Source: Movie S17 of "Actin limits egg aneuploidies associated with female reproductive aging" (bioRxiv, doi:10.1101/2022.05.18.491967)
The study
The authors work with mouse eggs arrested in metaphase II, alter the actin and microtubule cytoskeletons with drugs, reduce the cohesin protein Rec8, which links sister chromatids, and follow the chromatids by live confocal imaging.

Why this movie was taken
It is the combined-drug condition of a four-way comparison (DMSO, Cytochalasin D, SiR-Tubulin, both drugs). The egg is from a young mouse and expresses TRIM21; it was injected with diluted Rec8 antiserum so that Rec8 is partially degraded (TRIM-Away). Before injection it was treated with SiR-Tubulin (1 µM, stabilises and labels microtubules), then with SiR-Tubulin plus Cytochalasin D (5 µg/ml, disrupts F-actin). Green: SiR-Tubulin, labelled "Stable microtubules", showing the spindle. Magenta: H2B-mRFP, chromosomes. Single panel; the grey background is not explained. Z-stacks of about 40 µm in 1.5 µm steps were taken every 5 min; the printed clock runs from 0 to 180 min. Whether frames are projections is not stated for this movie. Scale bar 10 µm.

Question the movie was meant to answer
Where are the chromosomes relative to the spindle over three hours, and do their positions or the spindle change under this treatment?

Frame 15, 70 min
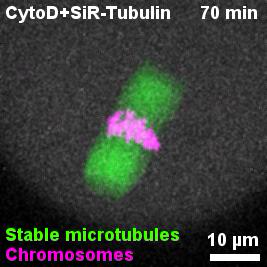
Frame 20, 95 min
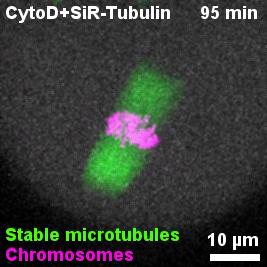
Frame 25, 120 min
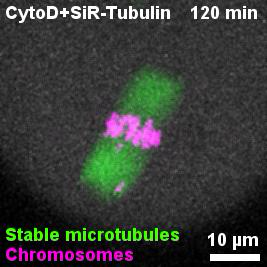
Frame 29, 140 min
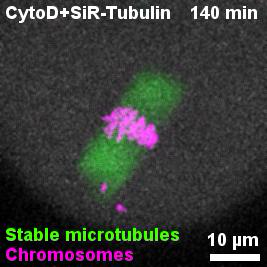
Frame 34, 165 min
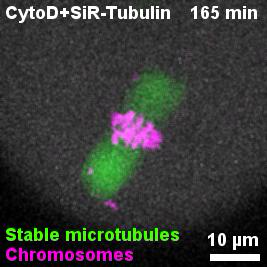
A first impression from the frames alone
Two elements leave one after another along nearly the same lane to one pole, with no visible partners opposite. Seen: the first body travels from the plate to the pole over frames 21-25. A second separates close to its departure site by frame 25 and follows a similar path to near the same pole. Nothing is visible in the other half-spindle during this time. Established: separated sisters attached to opposite poles should tend to part in opposite directions. Inference: these may be two sisters attached to the same pole, two misattached pairs, or chromatids whose sisters stay in the plate. Loss of the first might also destabilise its neighbour. A sequential same-pole loss would carry a different aneuploidy risk from symmetric splitting.

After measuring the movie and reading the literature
Two stray chromatids leave toward one spindle pole
In one mouse egg with weakened chromosome glue, two small chromosome pieces drift one after the other toward the same end of the spindle with no visible partner opposite; the sight is real, but it rests on two pieces in one egg and may well be chance.

No cause can be settled here: kinetochore labels, the full stack and more eggs of this condition are missing. What is seen is 2 bodies in 1 egg.

The egg is held in metaphase II with part of its Rec8 removed, actin disrupted and microtubules stabilised. Body A leaves the plate at frame 21 and is at the lower spindle end by frames 25-26, moving from 4.1 to 14.2 um. Body B is free by frame 25 and reaches 13 um by frame 29. Their 2D paths lie 0.6-1.4 um apart. In frames 21-32 the other half-spindle is empty in the displayed image. This blank is informative: a copy of A at 35% brightness was found 480 of 480 times, though one at 25% was not. A sister close to the plate would be missed, and the plate edge on that side hardly moves as A leaves.

Limits: a body had already left on the same side at frames 9-13 and returned; a dim object appears opposite from frame 33; and identities after frame 30 are lost.

The controls cut both ways. Counted as departures, solo ones are 3 of 11 in DMSO, 1 of 27 in Cytochalasin D, 1 of 1 in SiR-Tubulin and 4 of 6 here. So paired splitting is the commoner picture without SiR-Tubulin, and this egg differs. This goes against calling the event ordinary. But the Cytochalasin D movie is crowded, track starts are not independent, only two eggs had SiR-Tubulin, and SiR-Tubulin against DMSO alone gives p = 0.14. Successive same-side, same-lane starts are 1 of 3 here, 1 of 8 in DMSO and 2 of 13 in Cytochalasin D, so the lane itself is not special. Random departures fall within 0.9 um in projection about one time in five.

Best reading, about even odds: two pairs split one by one, each sister stayed at or was hidden by the plate, and the shared pole and lane are chance. Where the sisters are is inferred. The size of the bodies favours single chromatids, without a calibrated pair. Same-pole sisters, whole misattached pairs, unseen partners and one-sided release under stabilised microtubules remain possible.

The paper shows what seems to be this egg in Fig 4a but plots only scatter volume and speed. Its published version leaves random placement of chromatids open. Piecemeal escape is known from arrested human cells. I found no report of successive losses clustering by lane and pole; the search was limited.

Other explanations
1. Stabilised microtubules favour one-sided release: the sister stays bound at the equator, so solo departures are more than chance here. About 15%. For: solo starts 5 of 7 in the SiR-Tubulin movies against 4 of 38 without. Against: only 2 eggs; crowding; p = 0.14 against DMSO alone.
2. A partner is in the opposite half but outside the displayed planes. About 15%. For: projection not stated for S17; bodies vanish between frames 30-31 and 34-35. Against: an object as dim as the late upper one (peak 58-66) is above the 35% copy of A that was always found; Fig S4a, stills of this kind, is captioned maximum intensity projected.
3. A and B are sisters of one pair, both bound to the lower pole. About 8%. For: close departure sites. Against: they leave 10-20 min apart and travel separately.
4. Whole misattached pairs slide off the plate. About 7%. For: A looks two-lobed at frames 23-26. Against: size like other strays, uncalibrated.
5. Loss of A destabilised its neighbour, or one pole pulls more. About 5%. For: order and site; the lower half is brighter in SiR-Tubulin (160 against 128 at frame 25). Against: brightness depends on depth; same-lane succession 1 of 3 here against 1 of 8 and 2 of 13 elsewhere.
Noise or drift as the source of the bodies: rejected, they are far above background, persist, and were measured relative to the plate.

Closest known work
Nearest: PMC9858517 (opened by passages), the published version. Same experiment and movie. It discusses single chromatids repositioned to opposite sides of the equator, some cycling between sides (movie S15), and says that showing random misplacement needs better tools. Left as new: only the description of two successive same-pole departures in S17, and an untested hint that solo departures are commoner with SiR-Tubulin.
PMC3149067 (opened): human cells held in metaphase lose cohesion in an uncoordinated way, a few bodies leave first, single chromatids lie off the plate while other sisters stay paired, and taxol reduces this. Same: piecemeal escape. Differs: mitotic cells, no Rec8 depletion; no pole or lane analysis in the passages read.
PMC12618256 (opened by keyword; only a reference-list passage returned; abstract): dose-dependent REC8 degradation in mouse oocytes.
PMC5454377 (not opened; abstract): premature sister separation in aged MII eggs.

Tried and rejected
Withdrawn: my earlier statement that strays without a partner are ordinary in controls. It rested on frame counts; event counts give 3 of 11 (DMSO) and 1 of 27 (CytoD). Also withdrawn: that the dim late upper object supports a hidden partner; an object that bright would have been detected. Fisher p = 0.002 for 5/7 against 4/38 is not relied on, because starts are not independent and S15 is crowded. Plate area as a chromatid count: 61-69 um2 while A and B leave, and saturated. Noise statistics to decide single plane against projection: not comparable between movies. Identity links after frame 30: ambiguous at 5 min spacing. S13 (SiR-Tubulin, full Rec8 loss) would be a useful test but the limit of 5 movies was reached.

